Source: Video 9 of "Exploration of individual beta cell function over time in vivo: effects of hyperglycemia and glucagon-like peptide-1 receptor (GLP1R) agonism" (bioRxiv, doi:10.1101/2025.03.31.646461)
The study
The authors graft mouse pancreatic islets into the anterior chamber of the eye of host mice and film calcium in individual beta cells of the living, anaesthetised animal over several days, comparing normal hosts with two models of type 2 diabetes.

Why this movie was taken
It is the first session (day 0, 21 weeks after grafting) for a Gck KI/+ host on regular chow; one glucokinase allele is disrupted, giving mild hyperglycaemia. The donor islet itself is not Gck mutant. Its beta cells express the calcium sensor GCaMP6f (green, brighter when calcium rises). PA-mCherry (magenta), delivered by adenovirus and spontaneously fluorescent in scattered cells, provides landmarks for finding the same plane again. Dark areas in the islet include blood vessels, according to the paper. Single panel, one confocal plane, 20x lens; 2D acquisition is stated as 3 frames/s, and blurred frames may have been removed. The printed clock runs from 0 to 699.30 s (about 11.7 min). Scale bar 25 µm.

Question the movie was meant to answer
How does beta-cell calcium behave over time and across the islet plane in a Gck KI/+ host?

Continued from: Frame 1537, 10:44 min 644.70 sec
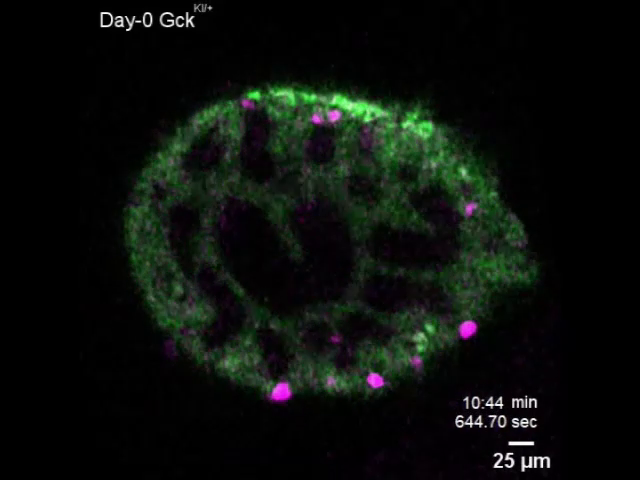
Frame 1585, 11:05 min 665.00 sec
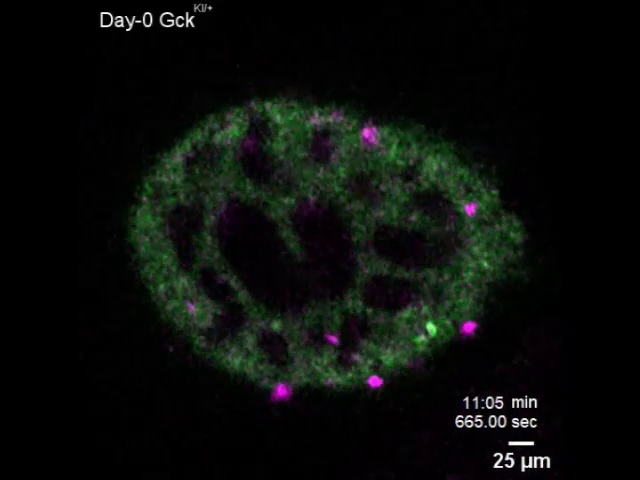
The upper-margin beta cells end their calcium rise quickly: GCaMP6f along the rim falls from intense at 645 s to baseline by 649 s, while the PA-mCherry pair and vessel-like spaces hold nearly steady. Depth is therefore an unlikely cause. Repolarisation closing calcium channels, with pumps clearing calcium, probably explains the fall.

A few cells on the lower side of the tip then pulse alone. A patch about 25 µm across is quiet at 651 s, bright at 655 s, weaker at 659 s and nearly gone by 662 s. The nearest landmark looks alike at 651 and 655 s, so real calcium entry is more likely here than in the earlier tip flares. With flares at 605 and 630 s, a local rhythm near 25 s is possible, if these are the same cells.

By 665 s the plane has moved: the pair fades and another landmark appears. The margin is dim at this level too, and the lower-margin cluster persists. Interior cords stay low, so the islet looks to be between wide rises.

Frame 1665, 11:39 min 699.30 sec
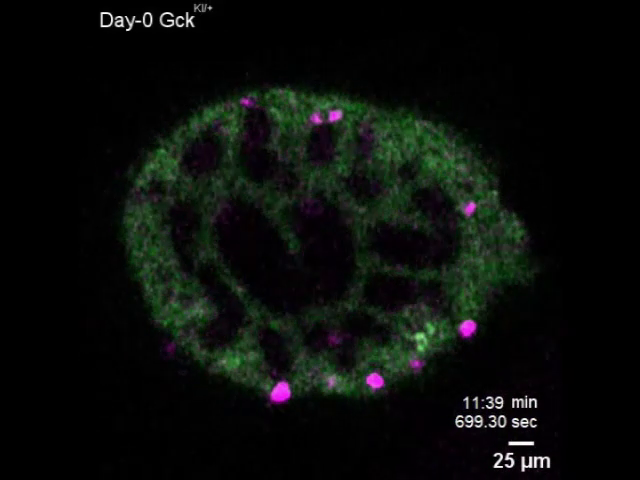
The beta cells stay in a quiet phase to the end of the movie: GCaMP6f is low along the upper rim, left margin, tip and interior cords in moments about 1.3 s apart. The earlier wide rises began near 513, 575 and 630 s, about 55 to 60 s apart, and the tip flares came 22 to 28 s apart. The next tip flare would have fallen near 680 s and the next wide rise near 685 to 690 s, and neither appears. Neither rhythm therefore continued as a steady clock, and the shell's bouts look intermittent. The network probably drifts in and out of threshold, but host glucose and anaesthesia are not shown.

Near 670 s the plane briefly reaches the smaller section, where the lower edge and the rest of the rim are now dim, supporting real calcium there from 575 s and from 630 s. The lower-margin cluster nearly vanishes at that level, returns by 676 s as the section widens, then stays steady, again as a depth-bound source. Slightly brighter left-margin patches at 695 to 699 s are too faint to call a new rise.

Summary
Beta cells couple glucose metabolism to calcium: glucokinase sets metabolic rate, K-ATP channels close, the membrane depolarises, calcium enters and insulin is released. Here donor cells with normal glucokinase sit in a Gck KI/+ host. GCaMP6f stays low across the islet for about the first 165 s. From 169 s, small groups of peripheral cells flare. A group at the upper margin fires five pulses about 30 s apart (peaks near 214, 245, 276, 306 and 336 s), while upper-left, left-margin and tip cells fire briefly at other times. After a lull, wide rises involving up to about half of the margin begin near 513, 575 and 630 s, with a 14 s upper-rim pulse at 550 to 564 s between them. In the last two wide rises the lower edge leads, the left margin follows about 6 s later, and the upper rim and flank come next. Upper-rim calcium is near baseline by 649 s, a few tip cells pulse at 655 s, and the islet is quiet from about 665 s to the end. The interior cords never clearly join.

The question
Beta-cell calcium in this islet is intermittent, peripheral and only partly coordinated: long quiet periods (0 to 165 s, 665 to 699 s), local pulses of 4 to 14 s, and wider rises that pass around the rim (513 to 525, 575 to 594 and 630 to 649 s). A local 30 s rhythm exists for about two minutes but does not persist. No rise sweeps the whole plane. The plane also moves in depth, shown by PA-mCherry cells swapping and vessel-like spaces changing size, and often does so during the wide rises. However, similar levels near 80, 122 to 134 and 670 s have a dim margin, so depth does not account for the flares. In the paper's day 0 movie of a normal host, by contrast, calcium rises about every 30 to 50 s during the first 280 s and the core rises with the margin. The contrast fits weaker recruitment here, but it is one islet per host and a different islet, without glucose readings, so it cannot show that hyperglycaemia is the cause.

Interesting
First, the outer shell fires while cells more than about 70 µm inside stay near baseline. Peripheral cells may be more excitable or better coupled than inner ones. The cords remain visible and the normal-host core can light up, so lost signal is not the whole explanation. Confidence is moderate. Fast volumetric imaging with a calcium-independent reference, then a glucose challenge or K-ATP blocker, would test it.

Second, activity returns to fixed sites. The upper-margin stretch beside the PA-mCherry pair fires repeatedly here, and in the day 1 movie of the same islet a matching stretch pulses with a median interval near 20 s, so this looks like a lasting excitable site; confidence is moderate. The lower edge leads the last two wide rises, a possible second site, with low confidence because only two events show it. Rim stretches hundreds of µm apart light within about 1 s, so one travelling front may not explain everything. Full-rate activation maps, silencing of early cells and blocking connexin 36 would separate these.

Third, a lower-margin cluster stays bright at one depth, ignores the pulses and appears in a matching place on day 1. It is a persistent source of unknown nature: its balance between channels matches that of normal tissue, so high sensor content or chronically high calcium are as likely as lipofuscin. Spectral imaging, a ratiometric sensor and staining of the recovered graft would separate these.

